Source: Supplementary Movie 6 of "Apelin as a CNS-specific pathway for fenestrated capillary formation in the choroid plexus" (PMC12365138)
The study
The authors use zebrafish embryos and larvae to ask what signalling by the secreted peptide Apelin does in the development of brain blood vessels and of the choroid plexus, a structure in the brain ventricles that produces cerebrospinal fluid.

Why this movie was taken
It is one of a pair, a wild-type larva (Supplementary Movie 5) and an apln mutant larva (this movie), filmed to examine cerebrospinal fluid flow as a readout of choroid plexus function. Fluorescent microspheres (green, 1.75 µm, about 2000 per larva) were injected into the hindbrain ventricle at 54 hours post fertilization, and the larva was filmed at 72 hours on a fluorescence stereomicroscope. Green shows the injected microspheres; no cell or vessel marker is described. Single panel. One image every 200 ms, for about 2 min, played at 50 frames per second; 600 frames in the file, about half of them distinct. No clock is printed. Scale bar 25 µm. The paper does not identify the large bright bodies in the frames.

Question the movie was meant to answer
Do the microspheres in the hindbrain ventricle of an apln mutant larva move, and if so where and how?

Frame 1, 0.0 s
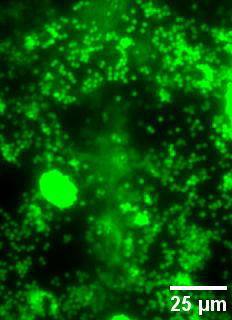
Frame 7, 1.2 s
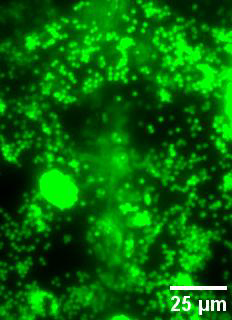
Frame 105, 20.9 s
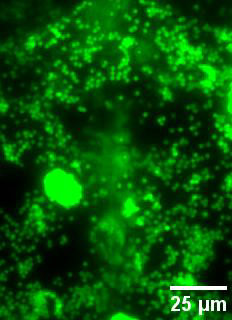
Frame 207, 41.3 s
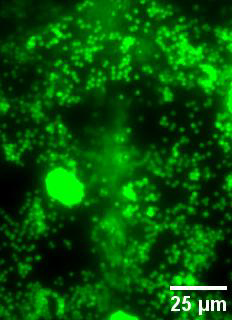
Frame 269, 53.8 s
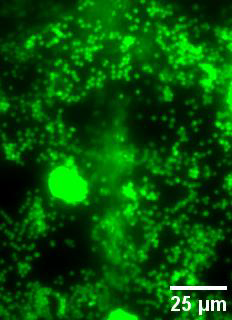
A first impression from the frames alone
A 16 µm oval body travels steadily toward the midline, faster than the tissue around it. In the frames the body moves about 12 µm in 120 s. The shared shift of held beads is about 3-4 µm, and beads just ahead of the body stay put until it reaches them. The heading changes little across bright and dim frames, and it differs from the heading of the loose beads in the midline strip, so the body is not riding that stream. A bead-laden phagocyte moving over the lining is one guess. At about 0.1 µm/s that would be brisk but feasible. A loosely tethered aggregate drifting, or a body on a separately moving sheet such as the roof, is also possible. A slow roll of the larva could also mimic this if the body lies at another depth.

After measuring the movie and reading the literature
Bright body creeps past the brain-ventricle lining
In one mutant fish larva, a bright body about 16 µm wide slid about 9 µm past the brain-ventricle lining in two minutes, in stops and starts, and one of four bead groups that it came near began to move with it, but nothing in the movie shows whether it is a cell or a clump of beads.

The question was whether the large oval body in an apln mutant hindbrain ventricle really moves faster than the lining, and what it is. Its identity, its depth and the force that moves it cannot be tested from this movie.

The motion is there in the one fully visible body. Its centre shifts about 12 µm in 120 s, and its front and rear edges advance together, so it is not swelling or glare. Beads held on the lining shift about 3-4 µm in the same time by tracking, and background tiles a little less. The net slide is 9-10 µm, roughly 5 µm per minute. Of 202 beads followed through the whole movie, only two on the body's own rim moved as far. Focus stayed constant.

The first reader's word "steadily" is wrong. The body starts at 0.13 µm/s, slows to 0.05, surges to 0.23 between 50 and 60 s, and then holds about 0.1. The tissue shows no such surge. Close to that time one bead cluster, which had drifted back about 2 µm toward the body, joins it and then travels with it. That speaks against simple parallax. But it is one of four objects that came within 3 µm as the body advanced; the other three kept near tissue speed. The body is therefore not shown to sweep up beads in general. It hardly changes shape and does not evidently turn.

The wild-type movie is a caution. It contains a similar body moving toward the middle, but there every held bead moves equally, at about 0.12 µm/s. That is creep of the whole larva, with nearly the same image heading as the mutant's body, so a sheet or roof shifting separately in the mutant cannot be dismissed. Independent motion is seen in one larva only, and nothing here bears on Apelin.

A phagocyte loaded with beads fits the speed, the stop-go motion and the single pick-up. Published zebrafish macrophages move at 2.2-7.8 µm/min depending on treatment, but change shape as they accelerate, and this body does not visibly do so. A cohesive bead clump pulled by cilia or a strand fits equally well.

The source paper says only that microspheres move in both genotypes; the body is not mentioned in the passages, supplements or review file searched. Phagocytes entering the injected fish ventricle are known, as are ventricle macrophages in mouse. This is a real but modest side observation needing a macrophage reporter and z-stacks.

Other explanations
1. Cohesive bead aggregate dragged by cilia, mucus or a tether, about 35%. FOR: rigid saturated body, occasional sticking, carboxylate beads at high density, held clumps nearby, slow-then-sudden motion as in stick-slip. AGAINST: no rolling, and a slow path unlike the darting beads in the midline strip. Neither excludes it.
2. Body on a separately moving sheet or at another depth (roof, slow roll), about 23%. FOR: the wild-type larva creeps bodily 14.6 µm at almost the same image heading (13.4, -5.9 against 11.2, -4.9), so mounts in this setup do move; three of four approached objects did not respond to the body. AGAINST: the 50-60 s surge has no counterpart in tissue, and one cluster did change to body speed. The decisive test, beads reappearing behind, cannot be made because the body moved less than its own length.
3. Glare, saturation or focus change, under 5%: both edges move, focus is flat.
4. Whole-field drift, under 2% as the full cause in the mutant, but it fully accounts for the wild-type body.

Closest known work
Nearest: PMC8115330 (opened in passages): zebrafish embryo macrophages migrate at 2.2-2.4 µm/min, 7.8 with MMP inhibition, changing shape as they go. Same: speed range. Differs: AGM, no beads, labelled cells.
PMC7390642 (opened in passages): labelled macrophages are recruited to the zebrafish hindbrain ventricle injected at 3 dpf. Same: site, stage, phagocyte arrival. Differs: microbe and not inert beads.
PMC4992281 (opened in passages): phagocytes migrate to the injected zebrafish hindbrain ventricle; same and different as above.
PMC7758622 (opened in passages): intraventricular macrophages in mouse. Differs: no bead-carrying motion.
PMC7017332 (opened in passages): cilia move 1 µm beads at several hundred µm/s in mouse explants and vesicles glide along walls. Differs: over a thousand times faster.
PMC8786916 (opened by keyword): zebrafish choroid plexus; nothing relevant.
Left as new: only that one unidentified bead-rich body slides over the lining during a bead CSF-flow assay. No paper found in 9 searches describes this.

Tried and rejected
Whole-field drift (tiles and 202 bead tracks; rejected for the mutant, sufficient for the wild type). Focus change and glare (flat sharpness, both edges move). Rolling in the image plane (rim matching; no sign of it). General bead collection: came out against the claim, 1 of 4. Long-range attraction of beads: not found. Beads reappearing behind the body: cannot be decided; one bead appears by the rear at frame 249 and is left behind, which could be a bead emerging from glare or one passed over. An apln effect: one larva per genotype, no claim.

